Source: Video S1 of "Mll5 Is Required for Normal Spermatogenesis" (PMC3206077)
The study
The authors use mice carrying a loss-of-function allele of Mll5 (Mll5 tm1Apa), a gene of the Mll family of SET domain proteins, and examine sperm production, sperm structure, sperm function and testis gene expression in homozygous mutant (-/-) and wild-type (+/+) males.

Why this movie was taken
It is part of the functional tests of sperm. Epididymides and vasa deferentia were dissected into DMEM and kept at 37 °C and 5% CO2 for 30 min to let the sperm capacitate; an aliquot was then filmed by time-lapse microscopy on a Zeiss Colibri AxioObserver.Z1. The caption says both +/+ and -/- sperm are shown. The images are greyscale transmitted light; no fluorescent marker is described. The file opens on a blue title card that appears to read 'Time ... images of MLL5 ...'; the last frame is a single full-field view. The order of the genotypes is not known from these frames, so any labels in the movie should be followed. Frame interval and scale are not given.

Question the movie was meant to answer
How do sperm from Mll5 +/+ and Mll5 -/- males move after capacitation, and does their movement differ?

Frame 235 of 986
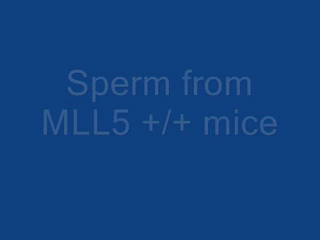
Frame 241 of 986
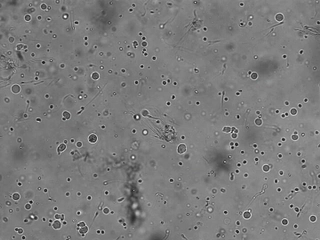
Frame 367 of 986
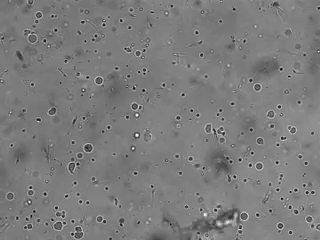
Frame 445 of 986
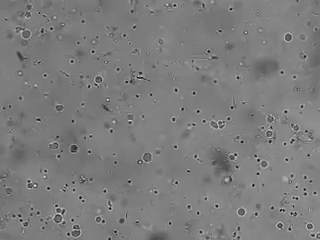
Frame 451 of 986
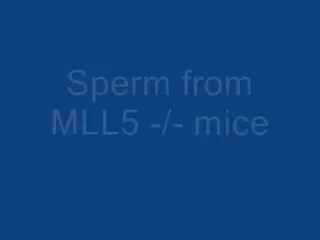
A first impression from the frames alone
Wild-type sperm may haul a large debris raft across the field as well as swing it. Seen: the mass turns back and forth between upright, horizontal and oblique. It also shifts to the right by roughly a third of the field width and leaves through the lower edge, while settled round cells keep their places. In several frames (339, 367) the fringed end trails and the bulk leads. Inference: attached sperm with partly aligned tails give net thrust as well as alternating torque, so the mass behaves like a poorly steered many-tailed swimmer. The notes describe the swinging and the exit, not a net journey. In the first -/- field, the triangular mass with similar processes stays put, but it may be stuck to the glass.

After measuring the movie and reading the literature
Swinging debris raft mostly drifts with the fluid
One long piece of debris in the wild-type sperm sample really does swing back and forth while it travels right and down, but pale floating specks elsewhere in the field also go right at broadly similar speed, so its sideways journey is more likely fluid drift than hauling by sperm.

The tests that would settle this, stopping the sperm and matching floaters at the raft's depth, cannot be run on the movie. A weaker test, comparing the raft with floating specks over the same intervals, gave a mixed answer.

The subject is one mass in one clip: a long piece of debris, fringed at one end, among wild-type sperm. Its motion is real. It alternates between upright and roughly horizontal; the horizontal posture is seen four times, 13-14 source images apart. Shortening and focus changes suggest an out-of-plane swing (inference). At equal phase the root moves 72 px right and 50 px down, the free tip 87 and 42 px: 22-27% of the field width, less than the third claimed. Settled cells barely shift. The mass is still partly visible at 411-433.

The first reader inferred hauling by sperm. If so, bodies without sperm should not share the travel. Three of four hand-checked pale floaters go right at 2.5-3.2 px per source image, against 2.0-2.6 for the mass. In a census, 11 of 11 pale-spot tracks with clear net travel go right, 6 of 6 at a stricter threshold; shuffled images give 3 and 0. Rightward drift above the settled layer is the simpler account.

Several measurements go against it. Over 261-311 the tip moved 1.1 px per image while an upper floater moved 3.1. Over 311-361 the tip (3.3) matched one floater (3.0) and not the other (1.3). The raft goes down throughout; most floaters do not. The floater nearest the raft barely followed. No tail is resolved on the floaters, but at this size a tail could be missed. A small active thrust therefore remains possible.

What drives the swing is untested. Attached sperm are likely, but are not resolved; cilia on torn duct tissue are possible. Sperm clumps can swim here: one completes a loop at about 18 px per image. The fixed mutant mass is no control, because the field around it is fixed too.

The paper uses the video only to say that moving mutant sperm are slower and go side to side; none of the passages or the figures and supplement I opened shows rafts or flow. The nearest known result is mouse sperm rotating, and sometimes shifting, eggs (PMC5335560). What remains new is one swinging, travelling debris mass of unproven cause.

Verdict: swing and travel real; sideways travel mainly drift, about 0.6; hauling not supported, about 0.25.

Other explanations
1. Sperm haul the raft (first reader's view), 0.25. For: the free bulk leads and the fringe trails; the mass's downward motion and uneven speed are not matched by most floaters; sperm clumps do swim as units here. One clump runs a full clockwise loop, 369 degrees, 460 px path in 26 steps, about 18 px/step, 337-433, and appears as a fibrous bundle when in focus near 391 (1 clump). Against: sideways the mass goes no faster than the floaters, and attached sperm are not resolved at 320x240. The clump's figure is path speed, so its contrast with the mass's net speed (about sevenfold) is only a rough guide.
2. Cilia on a torn epithelial strip drive the swing, 0.15-0.2. The dissection includes duct tissue; not separable here.
3. Stirring by swimming sperm clumps pushes floaters and mass, about 0.15, partly overlapping the drift reading. It could explain the uneven speeds.
4. Stage or whole-field shift: rejected, settled field shift under 0.5 px.
5. Codec or blended frames: rejected as a cause of travel over many source images; they blur fine detail.
6. Swing phase mistaken for travel: rejected, since like phases were compared.

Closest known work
Nearest: PMC5335560 (opened passages). Mouse sperm bound to eggs rotate them, 32 of 38 counterclockwise; the model includes egg translation, and a sliding motion once bottom friction is removed. Same: attached sperm turning, and sometimes shifting, a large passive body. Differs: spherical egg, steady spin. Left as new: only the description of one elongated debris mass swinging back and forth while it travels, with sperm as the cause unproven.
PMC4123693 (opened passages): Peromyscus sperm groups; small asymmetric groups gain average velocity, large star-shaped groups cancel and slow. Sperm only, no debris.
PMC7463926 (opened passages): bovine head-to-head agglutination, about survival and function.
PMC7231336 (opened passages): review of sperm-driven microtubes and particles; mostly engineered loads.
PMC9338266 (abstract opening only): motile chicken sperm bundles.

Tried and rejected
Automatic segmentation of the mass merged with neighbours and chose false regions after about 355, so ends were read by eye from gridded images, with an uncertainty I did not measure. Linking all dark spots made many cross-links and was not used for speeds. Ensemble block correlation showed no flow, but settled cells dominate it. Ring-cell templates often lost correlation; block and global shifts are used instead. The pale-floater follower jumped after about 359, so only 299-355 is used. One large steady vortex was considered; mixed clump directions and one closed loop argue against it. Projections of the -/- clips were too noisy to judge floaters there. Added on checking: time-matched speeds, which were mixed and lowered my confidence in drift, and a floater census with a shuffled-order control, which supported a shared rightward direction.

